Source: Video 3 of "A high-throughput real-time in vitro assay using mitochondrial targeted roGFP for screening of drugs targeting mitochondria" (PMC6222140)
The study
The authors make human cancer cell lines that stably express a redox-sensitive GFP in the mitochondria (mt-roGFP), and test it by several kinds of imaging as a live readout of what drugs do to mitochondria.

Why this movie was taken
It is part of the confocal time-lapse series following two mitochondrial readouts in the same cells. U2OS osteosarcoma cells with mt-roGFP were loaded with TMRM, a red dye held in mitochondria by their membrane potential, and given the cancer drug camptothecin (30 µM in the matching figure), with 10 nM TMRM kept in the medium. mt-roGFP is excited at 405 and 488 nm; a higher 405/488 ratio means more oxidised. Four panels, unlabelled, so identified by appearance: top left, fluorescence overlay (probably roGFP channels with TMRM); top right, DIC; bottom left, pseudocoloured roGFP ratio (no colour key; blue is probably low, orange-red high); bottom right, TMRM. The clock (days:h:min:s) runs from 0 to about 24.5 h. The scale bar is not legible.

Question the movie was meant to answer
Do mitochondrial redox state, membrane potential and cell shape change during camptothecin treatment, and how are any changes related in time within single cells?

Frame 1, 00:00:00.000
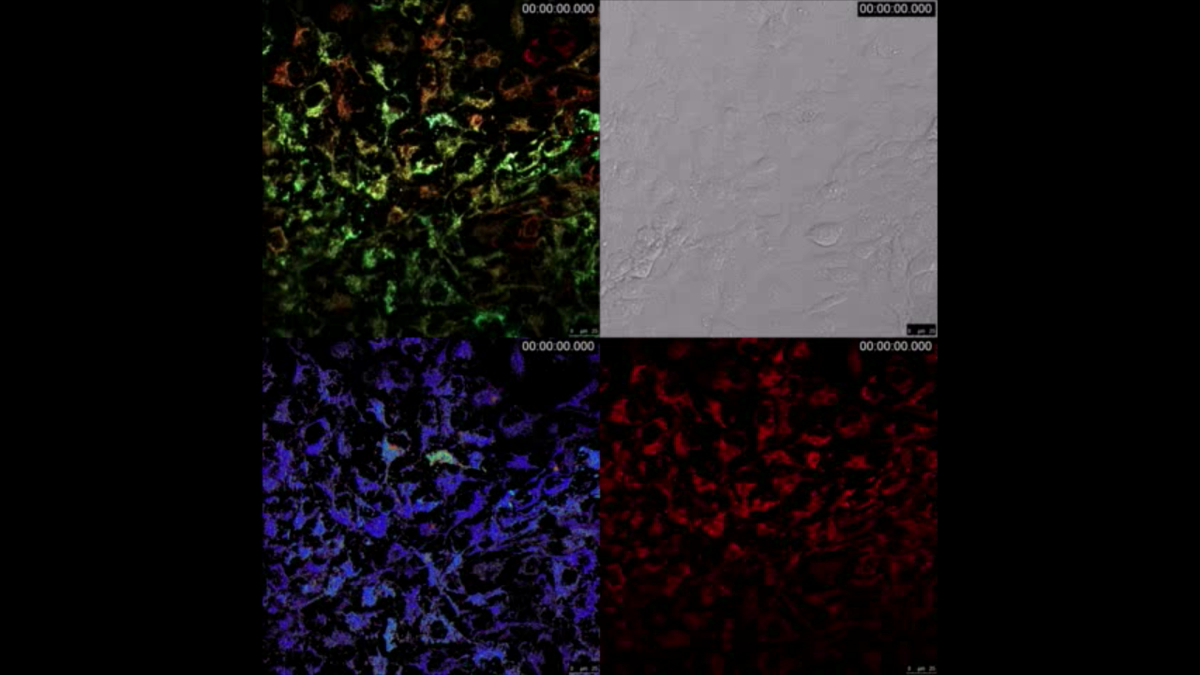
These are U2OS osteosarcoma cells whose mitochondria report two linked properties. Respiration pumps protons out of the matrix, and the resulting membrane potential draws in TMRM, a positively charged dye. In the matrix, mt-roGFP forms or loses a disulfide in step with the glutathione pool, which NADPH-dependent enzymes keep reduced. Camptothecin acts elsewhere, trapping topoisomerase I on nuclear DNA; in other work, replication turns these lesions into double-strand breaks, and persistent damage can reach mitochondria through BAX/BAK and outer-membrane permeabilisation. The movie can therefore ask whether oxidation, depolarisation or shape change comes first in each cell.

At the start most cells look healthy: they lie spread and flat in DIC, their mitochondria surround unlabelled nuclei and extend into processes, and they hold TMRM. The roGFP ratio is mostly low, so their matrices are probably reduced. The population is already mixed, however. One cell has a clearly raised ratio, and a neighbour has a small high-ratio patch. The first cell is well loaded with TMRM, so it is oxidised but not depolarised, and its bright roGFP probably means high expression. Cells with TMRM but little roGFP probably express little sensor. TMRM fades toward one edge of the field, perhaps from uneven focus or illumination, so each cell is best compared with itself.

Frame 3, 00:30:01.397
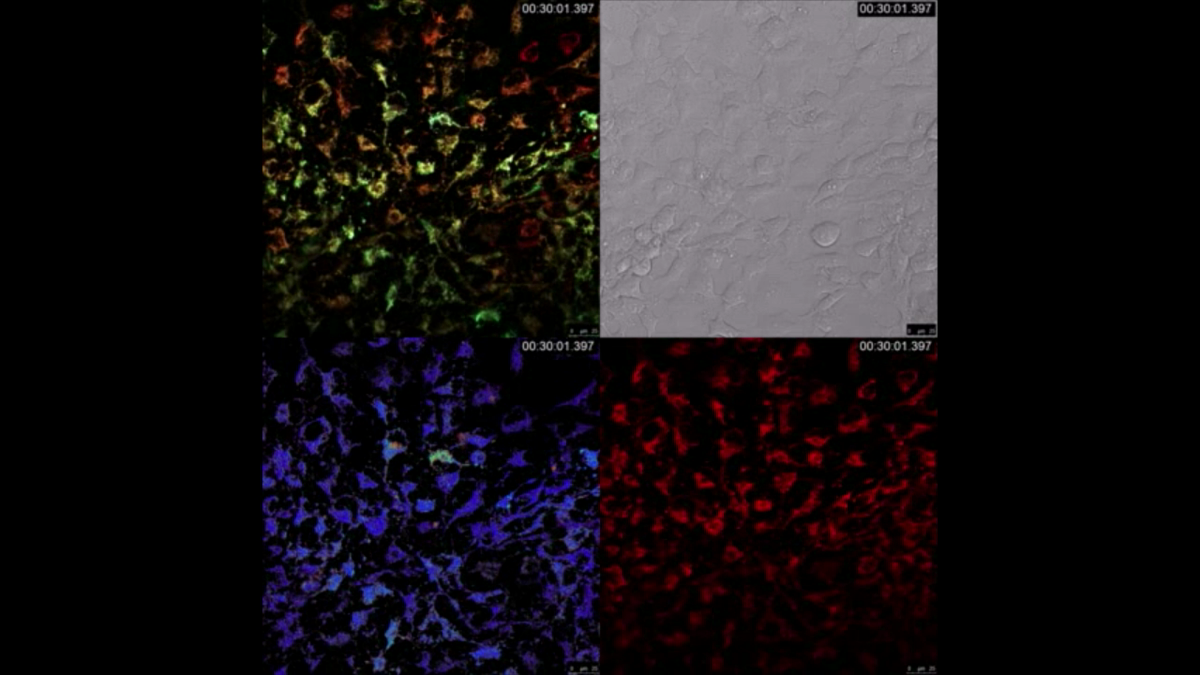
Half an hour in, the cells still hold their mitochondrial potential and keep their matrices mostly reduced: TMRM persists across the field and the roGFP ratio stays low in nearly all cells. The high-ratio cell and its neighbour's patch keep their values, so these differences were there from the start and are not drug responses in progress. TMRM looks slightly stronger in some cells, including two near the dim edge, where it now outlines the nuclei. Continued dye loading or a small focus shift could explain that as well as hyperpolarisation.

Shape is changing more than either readout. Mitochondria in several cells are gathered into more compact masses, and in DIC one cell has become rounder, as have members of a cluster. Rounding with mitochondria still charged could be early contraction, mitotic entry or handling stress. It is probably too early for apoptosis, since camptothecin damage generally needs replication and then hours of signalling to reach mitochondria.

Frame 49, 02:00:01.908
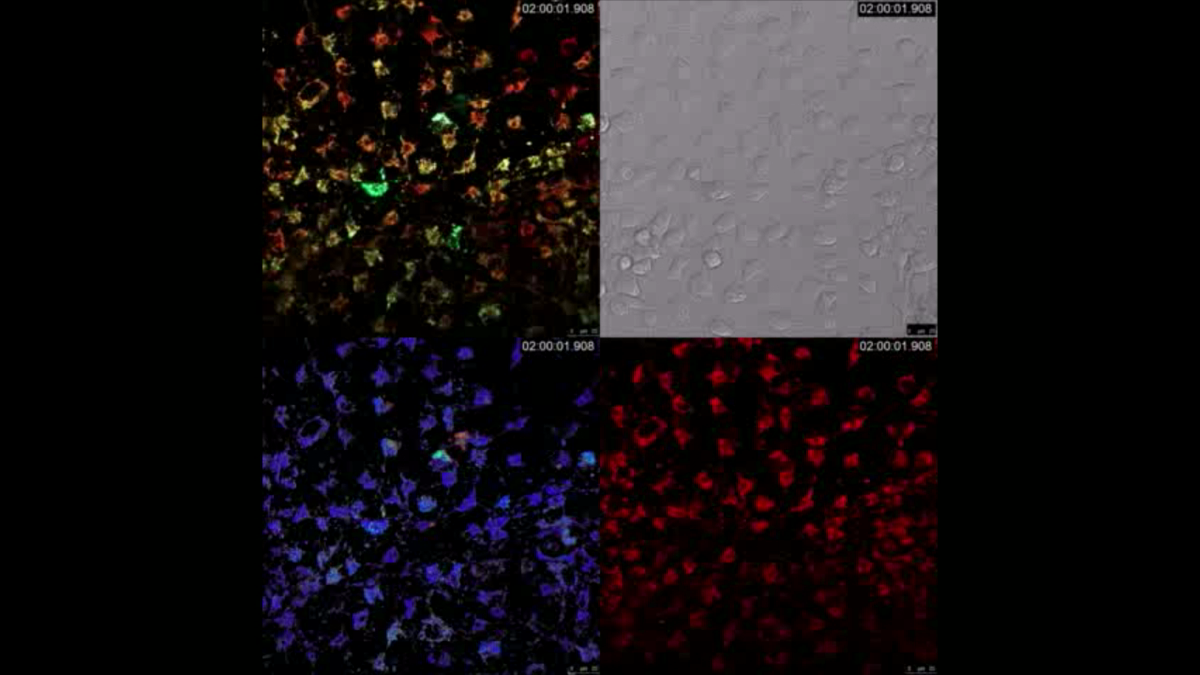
Two cells lose mitochondrial potential while the population as a whole stays charged. One loses its TMRM by one hour; the other, well loaded at half an hour, drains from about 1 h and is nearly empty by 2 h. Their roGFP ratio stays low, so here depolarisation comes without strong matrix oxidation. Their roGFP also brightens, perhaps because departing TMRM no longer quenches it. Two cells this early cannot be tied to camptothecin.

Most other cells brighten in TMRM while their ratio stays low. Continued dye uptake, hyperpolarisation, or denser packing of mitochondria could each contribute: networks keep withdrawing from processes into compact masses around nuclei, and their total area falls to about 60% of the starting value by 1.5–2 h. This retraction is the largest change so far, and it happens in cells that are still charged and reduced. The initially high-ratio cell falls to an intermediate value while still holding TMRM, suggesting its matrix is becoming more reduced, while a dim neighbour now reads high, though weak signal makes that ratio less secure.

In DIC, the large rounded cell flattens and loses its crisp outline while another rounds elsewhere, so rounding is probably not always death; mitosis remains possible.

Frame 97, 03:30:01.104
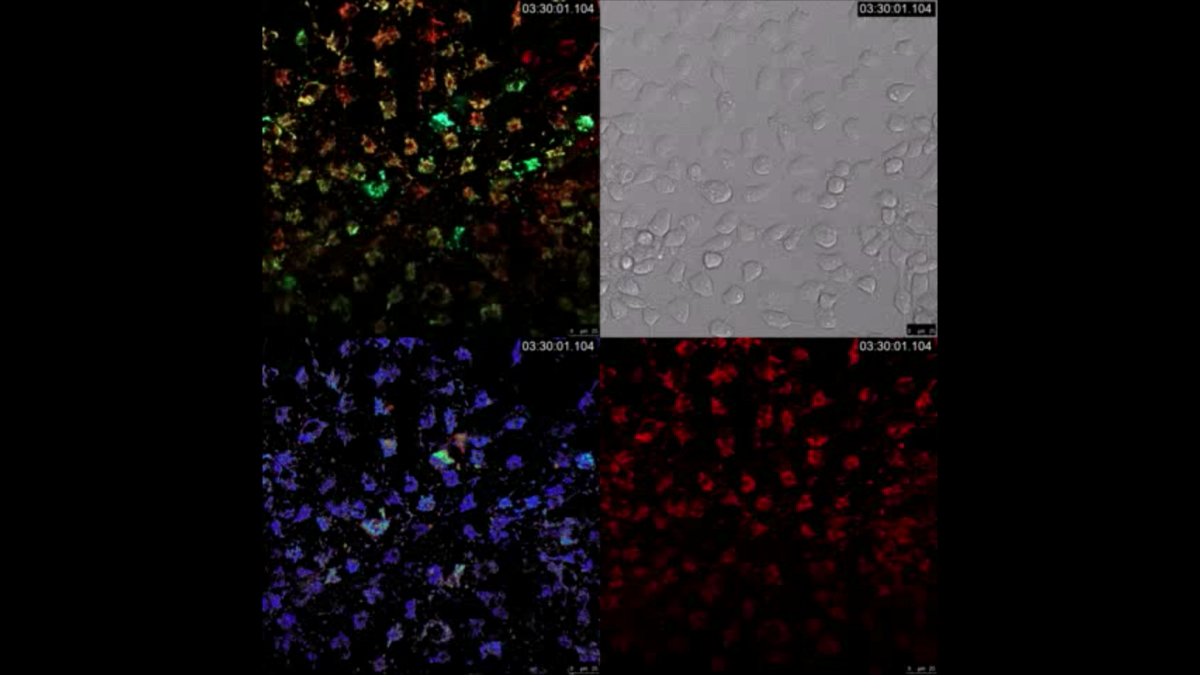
Mitochondrial potential is now failing in more cells, and the clearest losses come abruptly. Between 3 and 3.5 h, at least four more cells switch from mixed signal to bright roGFP with little TMRM. Loss of focus would not brighten one signal while removing the other, so these are probably true depolarisations, perhaps through outer-membrane permeabilisation or failing respiration. TMRM also fades across much of the field, but DIC focus has shifted and roGFP dims toward one edge too, so a population-wide fall in potential is less certain.

The newly depolarised cells keep mostly low ratios, whereas the two that lost TMRM by 1–2 h now read higher, patchily in one, with the rise beginning around 2.5–3 h. In those two, potential fell first and matrix oxidation followed about one to two hours later, possibly as NADPH-dependent reduction weakened. The initially high-ratio cell fits this order too: it loses its TMRM between 2 and 2.5 h and its ratio, which had been falling, turns upward afterwards.

More cells look rounded and compact in DIC, although sharper focus exaggerates this, and their networks remain drawn in around nuclei. One of the two earliest depolarised cells has become a swollen, granular body, so in it shape changes alongside oxidation.

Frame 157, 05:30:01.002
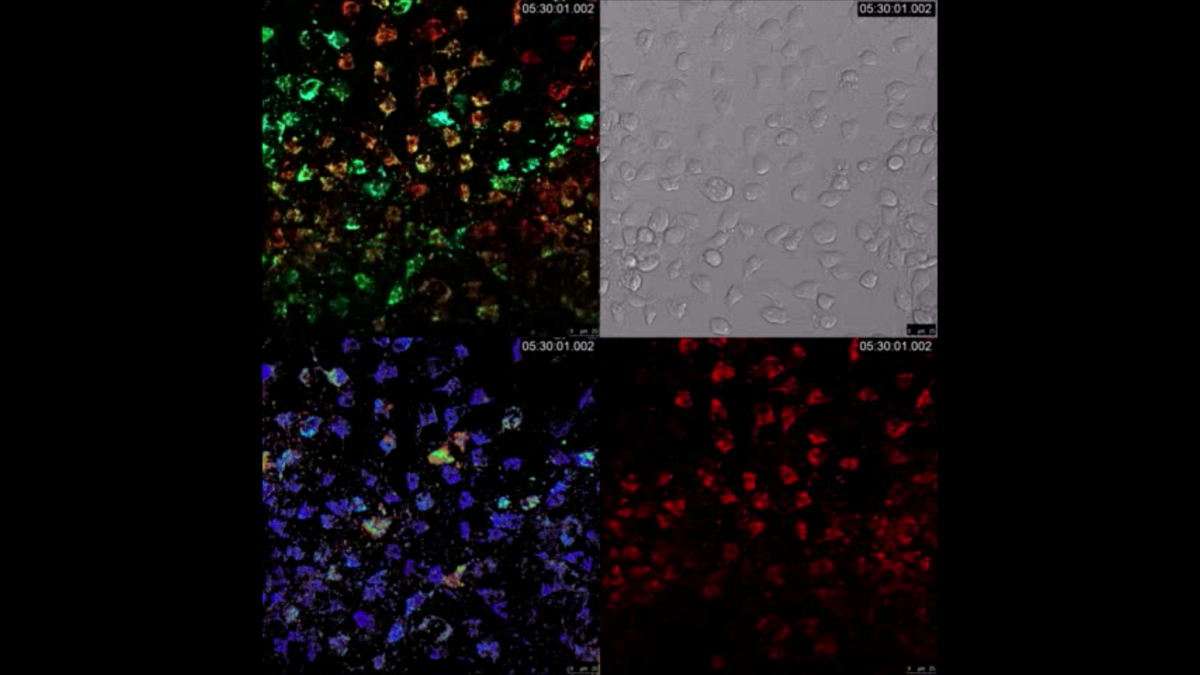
Mitochondrial potential is now collapsing cell by cell, and oxidation follows it. Many more cells, especially along one side of the field, have lost TMRM while keeping bright roGFP. One ring-shaped network still held full TMRM at 5 h and had lost nearly all of it by 5.5 h, with roGFP brighter and its ratio still low. Neighbours stay charged and reduced, which argues against the uniform fall in potential considered earlier. Each cell probably crosses its own threshold, as in outer-membrane permeabilisation, perhaps depending on cell-cycle stage and damage load.

Cells depolarised by 3.5–4 h climb to intermediate ratios over the next one to two hours, repeating the lag in the first cells, whose ratios also rise further. This suggests that matrix reducing capacity drains after the potential falls. A direct link is known: mitochondrial transhydrogenase uses the proton gradient to make NADPH, which keeps glutathione reduced (PMC5742237).

Shape can change soon after the potential: one cell that lost TMRM at 3–3.5 h is already blebbed in DIC at 4 h, while its ratio is still low, and another depolarised at 3.5 h blebs by 4–4.5 h. This is consistent with apoptosis, though no caspase or membrane marker confirms it. Other depolarised cells remain intact.

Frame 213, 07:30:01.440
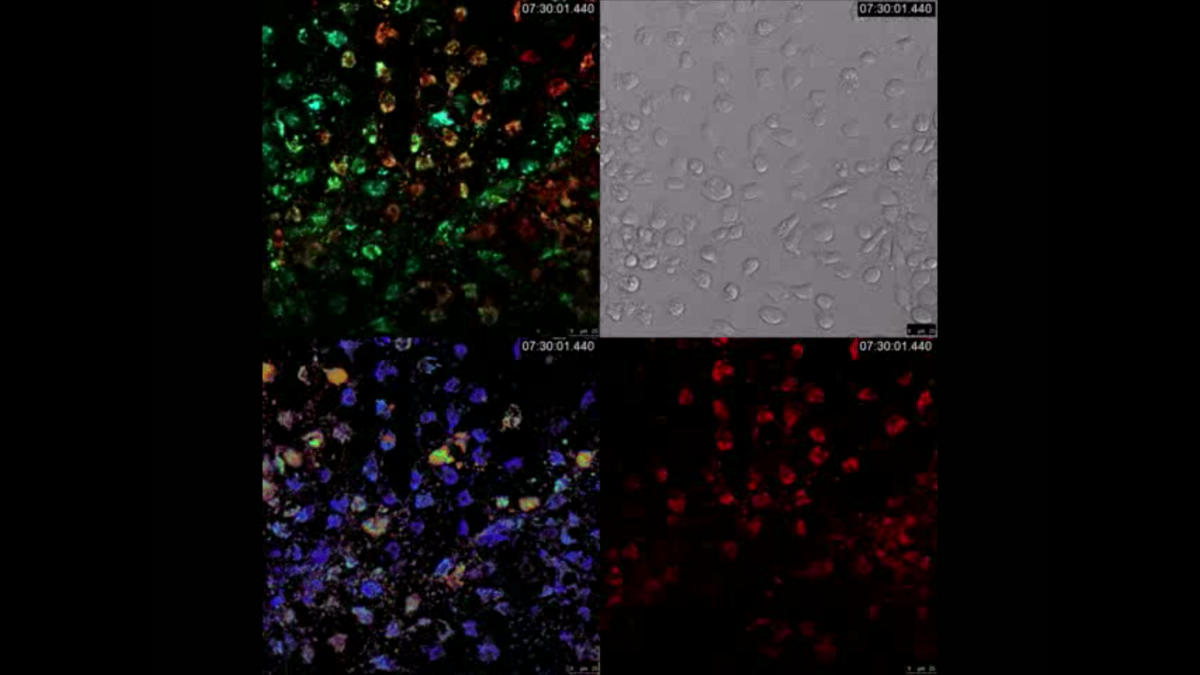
Oxidation is now catching up with the earlier losses of potential. Along the side where TMRM failed first, several depolarised cells climb from low or intermediate roGFP ratios to high ones. One at the edge goes from low at 5.5 h to high by 6.5 h; a neighbour climbs in steps until 7 h, and its signal comes to fill a rounded profile, so its network has probably collapsed or the sensor has spread. The former ring-shaped network seems to condense into a compact mass as its ratio rises.

Meanwhile TMRM loss spreads through much of the lower field, leaving many newly depolarised cells still reduced; close to half of the cells have now lost potential. Charged cells elsewhere remain almost uniformly low in ratio, which strengthens the order of potential first, oxidation later.

The lag is not fixed. In one adjacent pair, the first cell lost TMRM by about 6 h and still reads low; its partner follows only at 7–7.5 h, also with a low ratio. The pair now has a spindle-like outline in DIC although the first looked rounded at 5–6 h, so depolarisation does not simply mean rounding. Elsewhere more cells look rounded or granular, probably stressed or dying.

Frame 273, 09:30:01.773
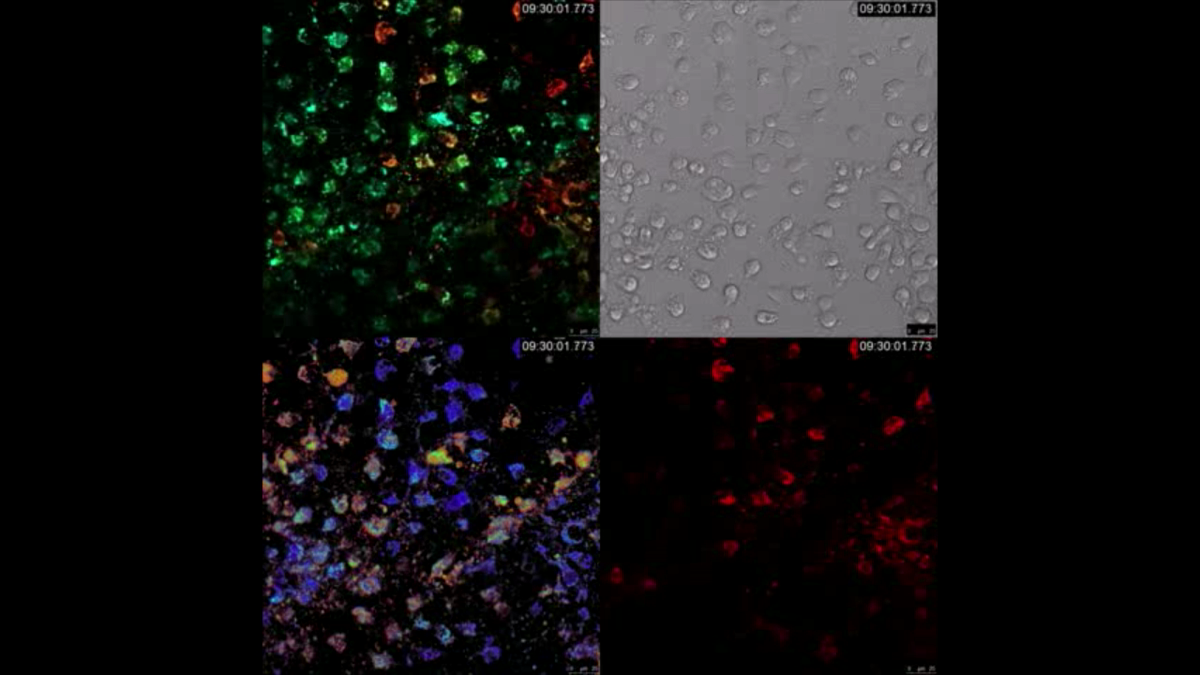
More of the charged cells lose mitochondrial potential, and oxidation advances through those that lost it earlier. Several upper-field cells that held TMRM at 7.5 h drop out one by one, mainly after 8 h, leaving bright roGFP with a mostly low ratio, so about two-thirds of the cells are now depolarised. Scattered neighbours and a cluster near one side keep both TMRM and a low ratio, which argues against bleaching or general dye loss.

The spindle-shaped pair finally oxidises. The cell that depolarised first begins to rise around 8.5–9 h, and its partner stays low until 9 h, then rises within half an hour, so their lags are roughly three and two hours. In DIC the spindle outline gives way to compact, rounded profiles by 8–8.5 h, before the ratio is clearly raised, so oxidation was delayed rather than spared and was not needed for rounding. Variable delays followed by a rise would fit a finite NADPH or glutathione reserve that eventually fails, though neither is measured. Elsewhere more cells look rounded or granular, probably dying.

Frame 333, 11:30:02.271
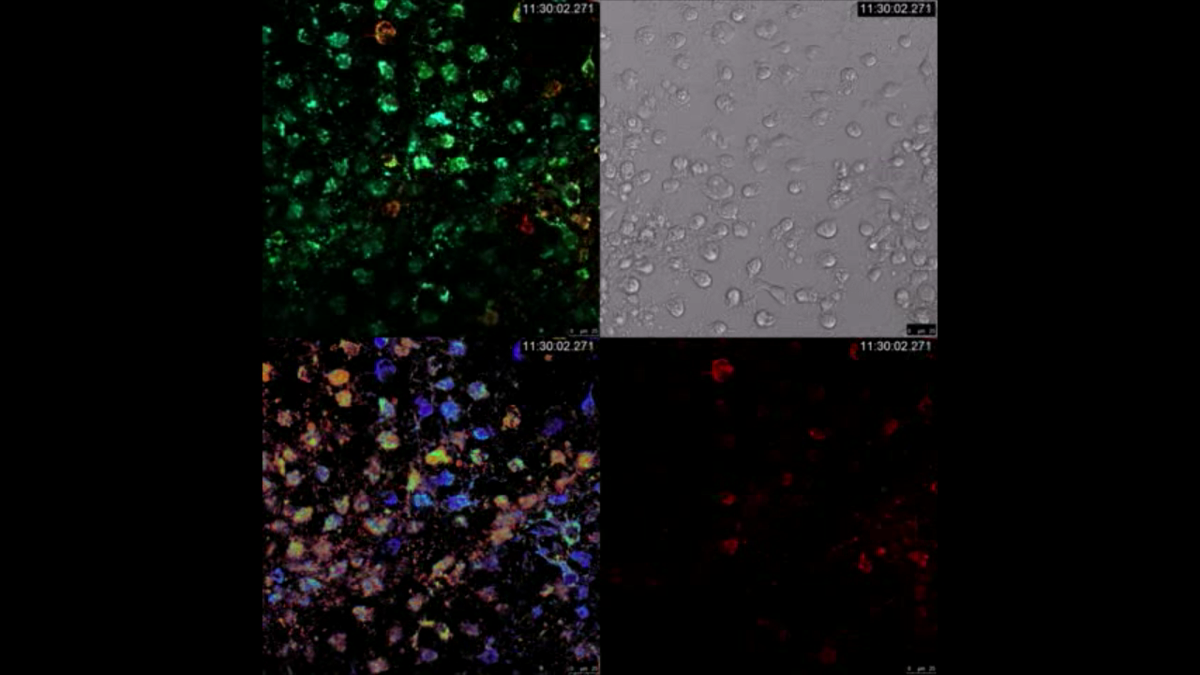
The last sizeable group of charged cells is now losing mitochondrial potential, and here oxidation follows closely; scattered cells across the field lose it too, leaving about one in ten still charged. The cluster near one side still holds strong TMRM at 10 h, then fades over about 1.5 h while its roGFP brightens. Its ring-shaped network keeps a low ratio through 10.5 h, begins to rise by 11 h while TMRM is still draining, and is intermediate by 11.5 h. The two-to-three-hour lag of the spindle pair is therefore not obligatory: these cells may have entered depolarisation with smaller NADPH or glutathione reserves, or they may be losing respiration gradually.

Cells that had already depolarised also oxidise. One in the upper field climbs from low to high within about 1.5 h, a central neighbour follows over two hours, and many in the lower field shift upward. A few cells keep TMRM, although it is weaker, and their ratios stay low. In DIC, elongated cells near the cluster give way to compact or granular profiles, probably as they detach or die.

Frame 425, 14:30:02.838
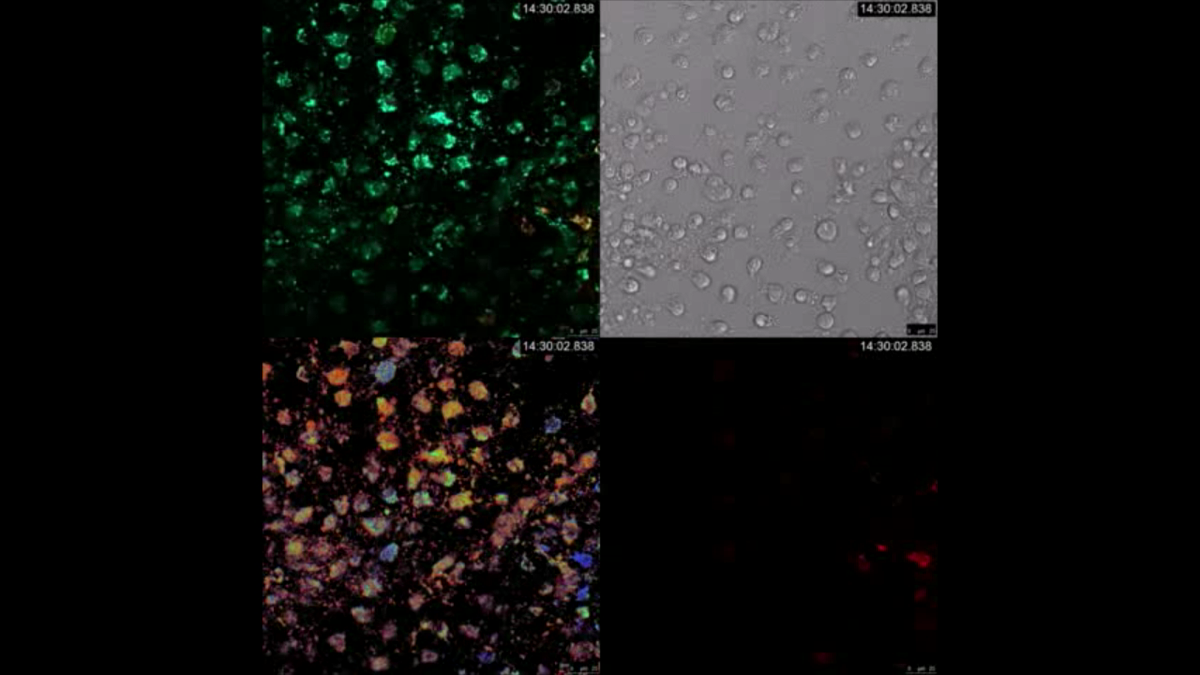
Mitochondrial potential is now nearly gone from the population, and matrix oxidation has spread to most cells. Two of the last charged cells show the sequence clearly. The upper one loses most of its TMRM between 11.5 and 12 h, and a central one between 12 and 12.5 h. Both keep a low roGFP ratio through 13.5 h, then start rising by 14 h, a lag of roughly 1.5–2 h.

Upper-field cells depolarised earlier climb to high ratios mainly by 13 h, and central neighbours follow more slowly. In the side cluster, process-like networks turn from low to raised around 13.5–14.5 h. Cells already high barely change, so their sensor may be near its oxidised limit or held at a new redox balance.

A few cells at that side keep both TMRM and low ratios, so charge still goes with reduction. In DIC, nearly all cells are rounded or granular, and the last elongated ones round up, yet many remain in place, so rounding has not meant prompt disintegration.

